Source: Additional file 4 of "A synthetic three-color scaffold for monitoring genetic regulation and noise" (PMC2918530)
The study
The authors built a plasmid carrying three fluorescent reporter genes (cfp, yfp, rfp), each with its own promoter, and use single-cell microscopy of Escherichia coli to characterise their expression and its noise.

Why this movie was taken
It follows reporter levels over time in a growing microcolony. The cells are wild-type E. coli MG1655 (low LacI, no TetR) carrying plasmid pZS2-123, on an agarose pad at 32°C with arabinose as carbon source to keep AraC induced. By design, LacI represses yfp and rfp, and AraC activates rfp. This file shows the yellow and red channels: going by the paper's figure colours, green is YFP (Venus) and red is RFP (Cherry), and both together look yellow to orange. The grey background appears to be phase contrast. CFP is not shown. Single panel, images taken every 10 min; no clock is printed and some frames repeat. The scale bar length is not given, and the white spots in later frames are not explained.

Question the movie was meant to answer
How do the levels of the two reporters vary between cells and over time as the microcolony grows, and how do they relate to each other?

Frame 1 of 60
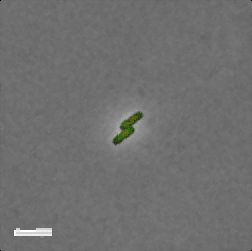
Two *E. coli* rods are founding a microcolony, and both are already making YFP and RFP. Each carries a plasmid on which yfp is repressed by LacI, while rfp is repressed by LacI and activated by arabinose-bound AraC. Wild-type *E. coli* makes only about 40 LacI monomers, or roughly ten tetramers, per cell (PMC5390046), which the plasmid's operator sites could partly titrate, so repression should be leaky; arabinose serves as both food and inducer, keeping AraC active. Fluorescent proteins like these are generally stable in *E. coli*, so a cell's level reflects synthesis balanced mainly against dilution by growth, and daughters inherit their mother's protein at division.

The experiment asks how the reporters vary as lineages expand. Fluctuations in shared factors (LacI, plasmid copy number, ribosomes, growth rate) should move both together, whereas AraC fluctuations or random bursts at one promoter should shift their ratio.

The two cells lie parallel and offset, touching near their ends, and are probably sisters that have slid past each other after division. Both show modest signal from both reporters, but the balance already differs: RFP contributes more in one cell, while YFP dominates most of its neighbour. Patchiness within each rod more likely reflects dim signal and compression than protein localisation, since both proteins should diffuse freely through the cytoplasm.

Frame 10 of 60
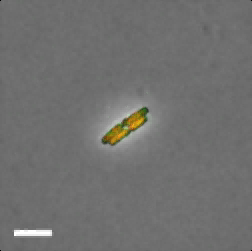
Both cells have grown through most of a cycle and divided, or nearly so, almost in step, while making reporter faster than growth dilutes it. They first slide alongside each other as they lengthen; mid-cell constrictions then appear in both, leaving a two-by-two block with a gap where four new poles meet. Such near-synchrony fits sisters born together.

YFP and RFP both brighten, but RFP gains more, so the YFP-dominated neighbour catches up with its RFP-richer partner and its daughters become the brightest pair. The joint rise points to a shared cause, perhaps recovery of growth on the pad, more plasmid copies or weaker LacI repression. The added RFP suggests strengthening AraC activation, or Cherry maturing and accumulating more slowly than Venus; these frames cannot separate the two, and display scaling could exaggerate the shift. Within each pair, the daughters look alike, as expected when they split one mother's cytoplasm.

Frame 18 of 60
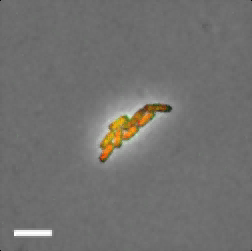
The microcolony has completed another generation: four cells have become eight over eight ten-minute images, about 80 minutes. The divisions remain only loosely synchronous, with one cell pinching before the rest. As daughters elongate against their neighbours, the straight block buckles, and one outer daughter swings into a bent tip.

Reporter levels now separate the lineages. Descendants of the initially YFP-dominated founder are bright and mostly RFP-rich, reversing its starting balance. The other founder's daughters, similar a generation ago, have diverged: one has a bright, YFP-richer pair, while the other's pair is much dimmer in both reporters. So similarity at birth lasts only until new synthesis replaces inherited protein.

The joint dimness suggests a cause shared by yfp and rfp. Uneven plasmid partitioning should also lower CFP, but in the companion movie of this colony the dim pair has about as much CFP as its neighbours. Stronger LacI repression, which acts on yfp and rfp but not cfp, therefore fits better. The differing RFP-to-YFP balance instead needs a promoter-specific influence, such as AraC activity or bursts. Fresh pairs still resemble each other.

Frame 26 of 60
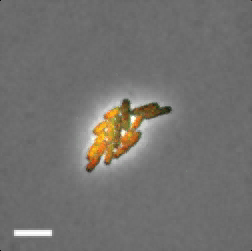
The microcolony has gone through another round of division, from eight cells to about sixteen in roughly 80 minutes, and is folding from a chain into a compact cluster. Growth drives the folding: the inner dim cell pivots upright and wedges between its brighter neighbours as it lengthens, then divides. The outer dim cell also divides, and its daughters slide side by side.

The dim lineage grows and divides alongside the others yet darkens further in both reporters, so its dimness does not reflect arrested growth. YFP and RFP fall by roughly a quarter over most of a doubling, so synthesis has probably dropped below dilution without stopping. CFP in the companion movie stays close to the colony average in these cells, which argues against few or lost plasmid copies. Persistence across a generation favours a slow, inherited cause specific to yfp and rfp, such as more LacI.

Elsewhere the RFP-to-YFP balance keeps shifting. Part of the YFP-richer pair's progeny gains RFP, approaching the bright majority, whereas the cell at the colony's opposite tip dims while staying RFP-rich, consistent with promoter-specific fluctuation on top of shared variation.

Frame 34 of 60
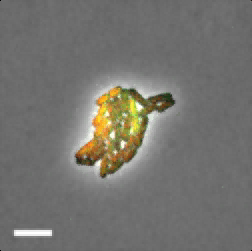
The colony grows through most of another doubling, and a strong reporter-specific change appears in one cell. The short, RFP-rich cell between the dim outer branch and the bright flank pivots upright, and over about an hour its YFP roughly doubles while its RFP holds or dips slightly, so YFP comes to dominate. It elongates and apparently divides into two end-to-end, YFP-bright daughters. Dilution alone would not raise YFP, so yfp synthesis must have surged, and the daughters would inherit the product. CFP in the companion movie stays nearly flat in these cells, so a rise in plasmid copy is unlikely.

Brief loss of LacI from the yfp operator is a plausible cause. A general fall in LacI should also release rfp, but Cherry may mature more slowly than Venus; a later RFP rise would favour that explanation.

Elsewhere, one flank stays bright and RFP-rich while the opposite flank and lower tip dim, so synthesis there probably lags dilution. The outer dim branch keeps growing and remains weak in YFP and RFP but not CFP, still consistent with stronger repression. Crowding in the core now makes individual lineages hard to follow.

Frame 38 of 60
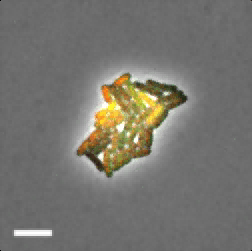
The YFP surge in the paired cells is now followed by RFP. Over a few images RFP rises by about a quarter while YFP holds near its peak, so the two end-to-end daughters go from YFP-dominated to strong in both reporters. They shift together, as sisters sharing inherited protein and regulators would. Because YFP has not yet fallen, the shift is a real gain of RFP rather than YFP dilution. RFP trails YFP by very roughly 40-50 minutes, which is compatible with LacI repression lapsing at both promoters and Cherry maturing slowly; mCherry took about 60-80 minutes to mature in other *E. coli*, against about 5 minutes for GFP (PMC3796512). A later, separate rise in AraC-driven rfp synthesis could also contribute.

On the bright flank, neighbours separate: two cells near the upper tip lose YFP and become strongly RFP-dominated, while a small cell just below them turns YFP-rich. Such opposite shifts side by side argue against a local environmental cause.

Continued elongation buckles the daughter pair into a bend and folds the dim outer branch back against the colony. A very dim cell pivots to bridge the two lower tips. The dim branch shows no clear reporter recovery.

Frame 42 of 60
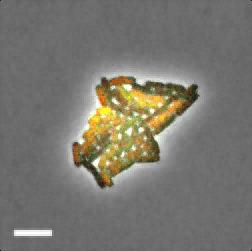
The paired cells that surged in YFP now change by losing it: both arms of the bend drift from near-balanced to RFP-rich as they lengthen, and the lower arm appears to be splitting into two. Their YFP falls by roughly a quarter to a third over 40 minutes, about what growth alone would dilute at the colony's doubling time near 100 minutes, so the yfp burst has probably ended. RFP falls much less, at least in the lower arm, so late-maturing Cherry or sustained AraC-driven synthesis must still be adding to it. A neighbouring cell stays YFP-dominated, so the shift is not colony-wide.

On the bright flank, the small YFP-rich cell keeps its strong signal while its RFP-dominated neighbour at the upper tip swings flat and dims, probably because its RFP synthesis has dropped below dilution.

Growth pushes the tips outward, and one tip cell turns across its flank. In the core, cells rearrange and close a large gap. The dim branch and the bridging cell elongate without clear reporter recovery, so their low expression remains heritable and compatible with growth.

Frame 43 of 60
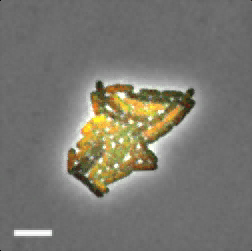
Reporter levels are largely carried over in this interval, as expected when stable proteins change mainly by dilution over a small part of a cell cycle, while growth continues to reshape the colony. The very dim bridging cell now lies flush against its neighbours because the gap behind it has nearly closed, probably as elongating cells expand into it. At the upper tip, a dim cell is pushed farther outward. On the opposite flank, a smooth edge folds into a notch, probably because the cells there buckled or divided.

The flat, RFP-dominated cell at the upper tip dims again, extending its earlier decline and supporting rfp synthesis below dilution. The small cell on the bright flank stays strong in both reporters, and a patch of the core remains YFP-dominated, so neighbouring cells keep different expression states. In the dim branch, a clearer indentation between two end-to-end cells suggests recent division, still without reporter recovery. The bent pair shows no clear further shift in balance.

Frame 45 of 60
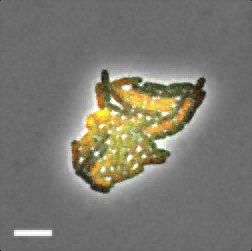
The paired cells keep growing and the lower arm now resolves into two RFP-rich segments meeting at a kink, confirming the division suspected earlier. The two share a similar balance, as expected for daughters inheriting one cytoplasm. The dim branch above bows inward and both ends of this region extend outward, probably because neighbouring cells are elongating at different angles. The very dim bridging cell also bends near its middle, consistent with a recent division that lets its halves hinge.

Elsewhere, RFP falls relative to YFP. The flat upper-tip cell loses more RFP, the core's YFP-leaning patch broadens, and the cells on the protruding flank narrow into a finger whose upper member turns from RFP-rich to YFP-leaning. Lower AraC-driven rfp synthesis followed by dilution could explain this, with some renewed yfp expression. RFP bleaching or display scaling might contribute, but the paired lineage stays RFP-rich, so the shift is not uniform. The dim branch still shows no clear recovery.

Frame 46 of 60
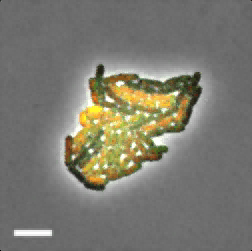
The microcolony mostly carries its expression states forward while growth strains its folded outline. In the dim branch, the indentation between end-to-end cells deepens into a sharp notch and a gap opens beneath its far end. This fits cells elongating against confined neighbours and hinging at a division site. The paired lineage's outer kink also tightens into a corner, and its arms stay RFP-rich.

On the protruding finger, the YFP-leaning upper cell now reaches past its RFP-rich neighbour, so the two have probably slid or elongated unequally. Their contrasting balances persist despite contact, as expected when fluorescent proteins stay within each cell and regulation differs between cells.

The two brightest flank cells remain strong in both reporters, so synthesis must roughly keep pace with any dilution. CFP in the companion movie is also well above the colony average there, so these cells may be sisters sharing high plasmid copy or another factor common to all three genes; weak LacI repression alone would not raise CFP. The dim branch and bridging cell still show no clear recovery.

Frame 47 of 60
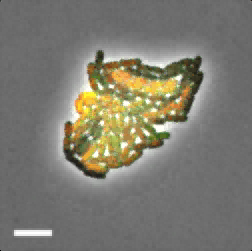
The microcolony is still expanding through internal growth, and each cell mostly keeps its expression state. Elongating core cells probably press on the bright flank, pushing its two strongest cells outward. Both remain strong in both reporters, and a YFP-rich patch now stands out just beneath them, perhaps a relative exposed by the rearrangement or a cell with rising yfp expression. More bright wedges appear among the core cells, probably gaps left as rods fan out at different angles.

The upper cell of the protruding finger becomes more clearly YFP-dominated, while the neighbour it touches stays RFP-rich. Its RFP may be diluting without replacement while yfp synthesis holds or rises, as expected if AraC-driven activation has weakened in that cell alone. Near the lower flank, a previously YFP-leaning edge now looks RFP-richer, so the balance is not shifting one way across the colony.

The paired lineage remains RFP-rich, and the dim branch and bridging cell still show no clear recovery.

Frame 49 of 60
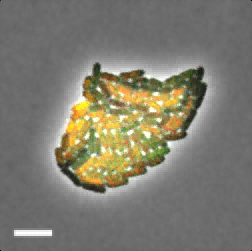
The microcolony is filling in its own folds as elongating cells turn expansion into tighter packing. The recess beside the YFP-dominated finger narrows until the finger is largely absorbed into a staggered row of cell poles. On the opposite flank, the notch below the brightest cells fills with bright cells, leaving a smoother edge. Growth against neighbours and adhesion to the pad probably forces rods to slide and align.

The absorbed finger is now part of a broader YFP-dominated cluster, still bordered by RFP-rich cells. Its YFP has risen while its RFP stays low, so yfp synthesis there outpaces dilution; division or repositioned relatives could also broaden the cluster. The bright flank cells remain strong in both reporters.

The bridging cell's bend sharpens into two end-to-end segments, supporting the suspected division, and both stay very dim. In the dim branch, the inner part looks slightly more YFP-leaning in both new images, perhaps from weak renewed yfp expression, but at such low signal display scaling could produce it.

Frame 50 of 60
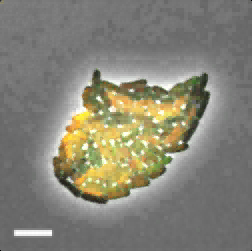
The microcolony keeps expanding by growth from within, and its cells largely keep their reporter states. On the bright flank, a cell in the strongest group now angles outward and leaves a small step below it, so the edge that had just smoothed is folding again. Cells elongating behind it probably force rods to slide or buckle. On the opposite flank, the YFP-dominated cluster pushes a short pole outward, and its recess beside the paired lineage's RFP-rich end cell narrows further. Their sharp contrast persists as they close up.

Several edge cells look less RFP-rich, including those at the colony's upper margin. Continued dilution of Cherry could explain this, but heavier compression mutes colour here, so a colony-wide fall is not established.

The dim branch retains a weak YFP-leaning patch near its tip, so yfp is probably still expressed at a low level in those cells. Its outer edge and both bridging segments remain very dim.

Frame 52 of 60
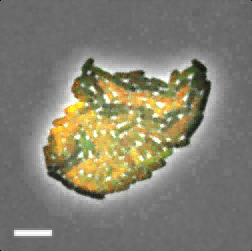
The microcolony keeps expanding at a steady rate, adding about 7-8% to its area in each image as cells elongate and slide. The bright flank moves outward and its strongest cells fan into a stair of staggered poles. The dim outer branch turns its slender tip into a broad, blunt one, probably because its end cell swings or slides alongside a neighbour. The upper-tip cell also tilts over. On the opposite side, the recess between the paired lineage's RFP-rich end cell and the YFP-dominated cluster has almost closed, and the cluster's protruding pole is drawn back into the row.

Most expression states survive this movement. The bright flank stays strong in both reporters, the paired arms stay RFP-rich, and a YFP-dominated core patch persists among balanced cells. Beside the YFP-dominated cluster, one oblique core rod brightens in YFP and stands out from its neighbours, with a smaller change in RFP.

Upper-margin cells remain dim and greatly reduced in RFP while their YFP holds. The colony average barely changes, so cell-specific dilution without replacement fits better than a colony-wide loss. In the dim branch, inner cells retain weak YFP and one pole shows some RFP. The outer row and bridging segments stay very dim.

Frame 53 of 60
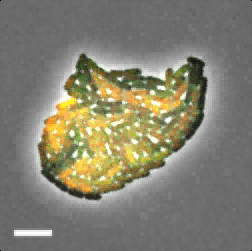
The microcolony keeps growing from within, and elongation closes more of its folds. The recess between the paired lineage's end cell and the YFP-dominated cluster is now gone, leaving a nearly continuous edge; cells on either side have probably slid into line as they lengthened. The bright flank's stair also smooths as its poles draw level. At the upper tip, dim cells converge into a sharper point, while the dim branch's end cell lies more squarely across its tip.

The core's YFP-dominated patch shrinks and breaks up among balanced neighbours. One image step is short for dilution alone, so rearrangement of its cells probably contributes. The topmost bright flank cell stays strong in both reporters, as expected if synthesis keeps up with growth.

The very dim bridging row now shows fresh pinches and probably consists of three or four end-to-end cells, so it has kept dividing. It and the dim branch's outer row show no new sign of recovery, so the colony still carries contrasting states side by side.

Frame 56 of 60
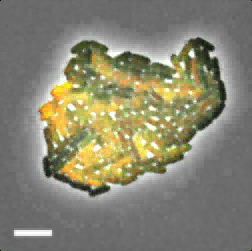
The microcolony is expanding steadily, and growth pressure is now bending its end-to-end cell rows and splaying them apart. The very dim bridging row shows this best: one end segment turns outward, then the opposite one swings upright, leaving four segments joined at kinks. Very low YFP and RFP expression therefore still does not prevent growth and division. The upper tip's point spreads into a blunt cap as a cell comes to lie across it. In the dim branch, rows separate near the tip and the outer row steps away, probably because cells elongate unequally.

Upper-margin cells lose about a third of their RFP and become YFP-leaning while their YFP hardly changes, consistent with Cherry diluting faster than rfp expression replaces it. The bright flank splays into separate poles yet stays strong in both reporters, and inner dim-branch cells keep weak YFP.

In the core, the oblique rod beside the YFP-dominated cluster lengthens and gains more YFP, becoming strong in both reporters without a matching CFP rise in the companion movie. Its yfp synthesis must exceed dilution, as in the earlier surge. The recess beside that cluster closed only temporarily: the edge is stepped again, with a YFP-leaning pole projecting.

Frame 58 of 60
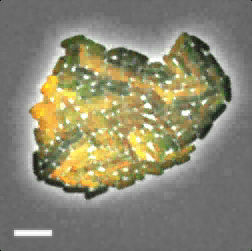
The microcolony keeps expanding, and its least fluorescent cells are still growing. In the dim branch, the curved outer row opens at its bend into two straight, end-to-end cells with a notch between them. They have probably divided there and hinged apart as growth behind them pushed outward. The very dim bridging row keeps the same four segments, which lengthen and straighten against the colony, so no further division is evident there. Neither row shows clear YFP or RFP recovery, so low expression continues to be inherited without obviously stopping growth.

Inner cells at the dim branch's tip spread into a broader, squarer end and keep weak but visible RFP as well as YFP, so both promoters are still expressed at a low level in those cells.

The bright flank's splayed poles partly close up, leaving one pointed pole, and remain strong in both reporters. The core rod that gained YFP is now among the brightest in the core in that reporter and has lengthened further. A dim group in the upper core looks more YFP-leaning in the last image, possibly from falling RFP, but one image cannot separate this from cell rearrangement or display scaling.

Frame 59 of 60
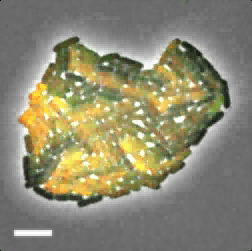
The microcolony keeps expanding from within, and its dark edge rows are hinging further apart as growth pushes them outward. The upright end segment of the very dim bridging row now parts from the next segment at the corner, as expected if division has left separate cells that pivot independently. At the upper tip, the blunt cap's end cell juts out as a distinct rod. The outer row of the dim branch closes one of its notches and straightens, although the larger notch at its bend persists.

A small patch beside that bend turns distinctly YFP-dominated, after only a faint trace one image earlier. RFP there stays lower, and CFP in the companion movie does not rise, so this could be the start of a yfp burst like the one seen earlier in the paired cells, perhaps from a lapse in LacI repression; rearrangement cannot yet be excluded. The rows bordering it remain very dim.

In the core, the rod that had gained YFP now appears as two end-to-end bright rods with a gap between them. It has probably divided, and both halves keep its high YFP and RFP, as daughters sharing one cytoplasm should. The bright flank advances outward, still strong in both reporters, so its high expression continues to survive growth.

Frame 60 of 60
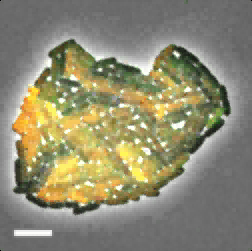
The microcolony ends the movie still growing from within, with contrasting reporter states intact. Beside the dim branch's bend, the YFP-dominated patch persists as a narrow, rod-like streak while RFP stays much lower. That makes a one-image display artefact less likely and favours real yfp expression in one or two cells, although exposure of an already YFP-rich cell remains possible. If LacI repression has lapsed, RFP might follow as it did in the paired cells, but the movie ends too soon to tell.

At the corner of the very dim bridging row, a cell now lies crosswise with its pole pushed outward, probably by elongation of the cells behind it. The upper tip's jutting rod settles back against its neighbours. The two bright core rods and the bright flank keep both reporters.

Overall, YFP and RFP still rise and fall together between lineages, but CFP in the companion movie is far more even and remains near the colony average in the dimmest cells. The shared swings therefore probably come mostly from a regulator of yfp and rfp alone, most simply LacI, rather than from plasmid copy. The bright flank, high in all three, is an exception. Shifting YFP-to-RFP balances show promoter-specific variation on top.

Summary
Each *E. coli* cell synthesises YFP and RFP from one plasmid, dilutes them by growth and passes them to its daughters. LacI represses both genes; AraC activates rfp. No two frames are identical and growth is regular, so the 60 images at ten-minute spacing span nearly ten hours; colony area doubles about every 100 minutes.

Two founders (frame 1) became about sixteen cells by frame 26 and, judging by area, roughly 130-150 by frame 60, folding and packing as they elongated. Both reporters rose by frame 10, and lineages had diverged by frame 18. In one cell, YFP doubled by frame 34, RFP rose by frame 38 while YFP held, and YFP then fell at about the dilution rate by frame 42. The bright flank stayed strong in both reporters, while dim and very dim rows kept growing. From about frame 42, upper-margin cells lost RFP. One core rod gained YFP from about frame 51 and apparently divided by frame 59. A YFP-dominated streak appeared beside the dim branch at frames 59–60.

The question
The movie answers this partly. Variation between cells is large and clear: bright, dim and differently balanced cells lie in contact by frame 46 and still do at frame 60. Levels persist for about a generation or longer in some lineages, yet also shift over a few images (frames 27–42). YFP and RFP mostly vary together; their local display signals correlate at about 0.8–0.9. In the companion movie of this colony, CFP varies much less and, from about frame 34, correlates with them at only about 0.3–0.5. Most shared YFP and RFP variation therefore looks specific to those two promoters, most simply through LacI, rather than due to plasmid copy or general expression capacity. Balances also change independently (frames 34, 38, 46 and 59–60), showing promoter-specific variation. Crowding, light from neighbouring cells, cyan autofluorescence, saturation and unknown display scaling limit these measurements, which do not formally separate noise sources.

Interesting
1. RFP trails a YFP surge by very roughly 40–50 minutes (frames 27–38) with nearly constant CFP. LacI repression may have lapsed at both promoters, with Cherry maturing more slowly, as reported in other *E. coli* (PMC3796512); a separate AraC-driven rise is possible. Confidence is fairly high for the sequence, low for the cause. Test: add IPTG and measure the lag, swap the fluorophores, and measure maturation after blocking translation.

2. Dim rows grow through several divisions (frames 18–60) with low YFP and RFP but near-average CFP, which argues against plasmid loss or low copy. Inherited high LacI could explain them. The bright flank's topmost cells are high in all three, so plasmid copy may matter there. Confidence is high that dimness persists, moderate that copy number is not its cause. Test: image a tagged LacI with the reporters, add IPTG to dim rows, and subtract autofluorescence using plasmid-free cells.

3. Upper-margin cells lose RFP while YFP levels off (frames 42–60). In one followed cell, RFP fell by a third over 50 minutes (frames 42–47), close to dilution without replacement, whereas the colony average fell little. AraC activation may have weakened, perhaps through uneven arabinose uptake. Confidence is moderate that the loss is cell-specific, low for the cause. Test: express the AraE transporter constitutively, or replace rfp's promoter with an AraC-independent one.

